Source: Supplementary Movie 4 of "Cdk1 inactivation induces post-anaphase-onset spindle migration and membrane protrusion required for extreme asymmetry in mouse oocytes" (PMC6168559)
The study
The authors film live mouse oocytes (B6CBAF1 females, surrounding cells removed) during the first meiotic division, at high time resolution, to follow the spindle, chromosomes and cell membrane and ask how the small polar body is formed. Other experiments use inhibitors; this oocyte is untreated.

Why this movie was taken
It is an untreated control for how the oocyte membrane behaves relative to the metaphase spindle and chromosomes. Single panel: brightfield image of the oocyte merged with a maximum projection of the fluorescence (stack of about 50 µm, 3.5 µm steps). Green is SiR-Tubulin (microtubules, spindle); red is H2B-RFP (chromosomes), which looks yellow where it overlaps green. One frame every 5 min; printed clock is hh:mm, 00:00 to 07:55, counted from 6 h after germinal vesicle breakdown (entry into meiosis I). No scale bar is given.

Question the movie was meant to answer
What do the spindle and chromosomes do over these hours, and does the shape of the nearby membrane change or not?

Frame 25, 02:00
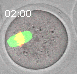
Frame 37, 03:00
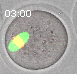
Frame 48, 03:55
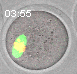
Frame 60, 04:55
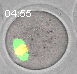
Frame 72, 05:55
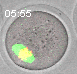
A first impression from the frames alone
The spindle spins further than it orbits, in a sense that simple rolling or wall shear would not give. Seen: the spindle's axis turns by roughly 120 degrees while its centre slides by up to about 65 degrees of circumference, both in the same rotational sense. Deeper granules drift the same way and cortical ones barely move. Established mechanics: solid-body transport would give equal spin and orbit, while rolling along the cortex, or shear between moving inner cytoplasm and a still cortex, would tend to turn the spindle the opposite way. An elongated body complicates but does not remove this argument. Inference: a torque acts on the spindle itself. A tangential pull on the pole nearest the cortex would explain why that pole leads, why the body trails behind it, and why turning ends when the axis is nearly parallel to the cortex. In that case the granule drift would be partly a consequence of spindle movement.

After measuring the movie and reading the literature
Stalled egg spindles turn while gliding pole-first
In both of the two filmed mouse eggs that stalled before dividing, the chromosome-carrying spindle moved along the cell edge with the same end in front and turned further than it travelled round the cell, while the nearby cell contents turned the same way but several times more slowly.

The cause could not be tested: no movie I opened images actin around, tracks in 3D, or perturbs a stalled spindle at the cortex. What follows is motion, in two cells.

A mouse oocyte normally brings its first meiotic spindle to the cell edge end-on, then divides. This one stalled and its spindle went on moving. Between frames 25 and 84 the axis turned 117 degrees while the centre moved 52 degrees round the cell, in the same sense, against noise of 2 to 3 degrees. The reader's observation holds, with the orbit slightly overstated. Projected length changed little, so this is mainly an in-plane turn.

Movie 5, the one other stalled oocyte, does the same in mirror image: spin 106, orbit 82 degrees. Its repeat is weaker. Spin is faster in 6 of 8 hourly blocks, the excess is about 15 degrees before late foreshortening, and it does not clearly end parallel.

The cytoplasm does not carry the spindle round at its own rate. Beside it, Movie 4 granules turn at 5, 8.5 and 1.4 degrees per hour against spins of 19, 48 and 28; Movie 5 gives 1 to 6 against 9 to 21. The method underestimates slow rotation, but recovered 25 to 38 from a synthetic 40 in Movie 4. Deep drift in Movie 4 began before the turn, so some contribution from flow remains possible. A torque on the spindle is a supported inference.

Its source is undecided. The reader's pull on the cortical pole predicts a pivot behind the centre. That is found early in Movie 4 and in most of Movie 5, but in late Movie 4 the pivot sits at the centre while the spindle still turns fast, and the pole has left the edge. I slightly prefer continued pole-first propulsion: each spindle advances toward its cortical pole in 15 of 15 half-hour steps, in the direction of its initial tilt. Yet that count is partly geometric, and a test against other body-frame directions did not single out the long axis. I give propulsion 40 and pull 30 percent.

A dividing oocyte showed no comparable turn beforehand and chromosomes without a spindle did not visibly orbit; each is one cell.

The source names the rotation in a legend and shows both oocytes in Supplementary Figure 3, discussing only the lack of protrusion. Nearest in print are drug-treated meiosis II spindles circling the periphery while nearly parallel and pole-first meiosis I migration. What is new is the measurement in two stalled metaphase I oocytes. Tracking the 25 stalled oocytes per group in 3D with F-actin would decide it.

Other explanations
(a) Tangential pull on the cortical pole (the reader's), about 30 percent. For: cortical pole travels further in Movie 4 (31.8 against 22.1 px); pivot lies behind the centre, near L/6, in Movie 4 frames 25-48 (-5.6 px against 4.2-4.4) and in 4 of 5 Movie 5 epochs (-6.3, -4.3, -3.6, -4.5 px against 4.8-6.4; the fifth is -16.9). Against: in Movie 4 the pivot moves to -2.0 and +0.3 px in frames 49-72 with spin still 30-39 deg/h, and the pole leaves the cortex. The pivot test therefore favours the pull in Movie 5 and early Movie 4, and opposes it in late Movie 4. (b) Chromosome attraction or polarised flow favouring a parallel posture, about 15 percent. For: Movie 4 stops near 90 deg; attraction is known (PMC8448345). Against: chromosomes come only 1.3 px nearer the cortex in projection; Movie 5 is still 56 deg from the radius at frame 77 and 74 deg at frame 95. (c) Streaming, about 10 percent. For: deep drift precedes the turn in Movie 4 and has its sense. Against: local rotation is several-fold below spin; PIV underestimates slow flow. (d) Tilt or whole-oocyte rotation, about 5 percent: excluded as the main cause in Movie 4 by length and still outer granules; a late tilt share in Movie 5 is likely.

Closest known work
Nearest: PMC8448345 (opened, passages). Same: a spindle travels round the oocyte periphery without polar body extrusion (10 of 35 with Bi-2536). Differs: activated meiosis II, drug, spindle stays almost parallel. PMC6959240 (opened, passages): meiosis I migration in the leading-pole direction by FMN2 actin pushing, with a model that includes rotation; differs in being migration from the centre. PMC3690527 (opened, passages): parallel metaphase II spindle and Ran/Cdc42 cortex. PMC3179692 (opened, passages): meiosis II rotation in the opposite direction, parallel to perpendicular. Source PMC6168559: shows and names the turn, unmeasured. Left as new: the measured spin against orbit, and against cytoplasm, in 2 stalled metaphase I oocytes.

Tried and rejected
Cytoplasmic rotation equal to spin. Tilt as main cause in Movie 4. Whole-oocyte rotation in Movie 4. Fixed handedness: the 2 oocytes go opposite ways. Wall contact as sole cause in Movie 4. A constant pull on the cortical pole in Movie 4, but not in Movie 5. Axial drive as proven: the offset test failed to single it out. Short-lag integer PIV locks to zero on static background and gave about 0 in most epochs; not used as evidence of still cytoplasm.

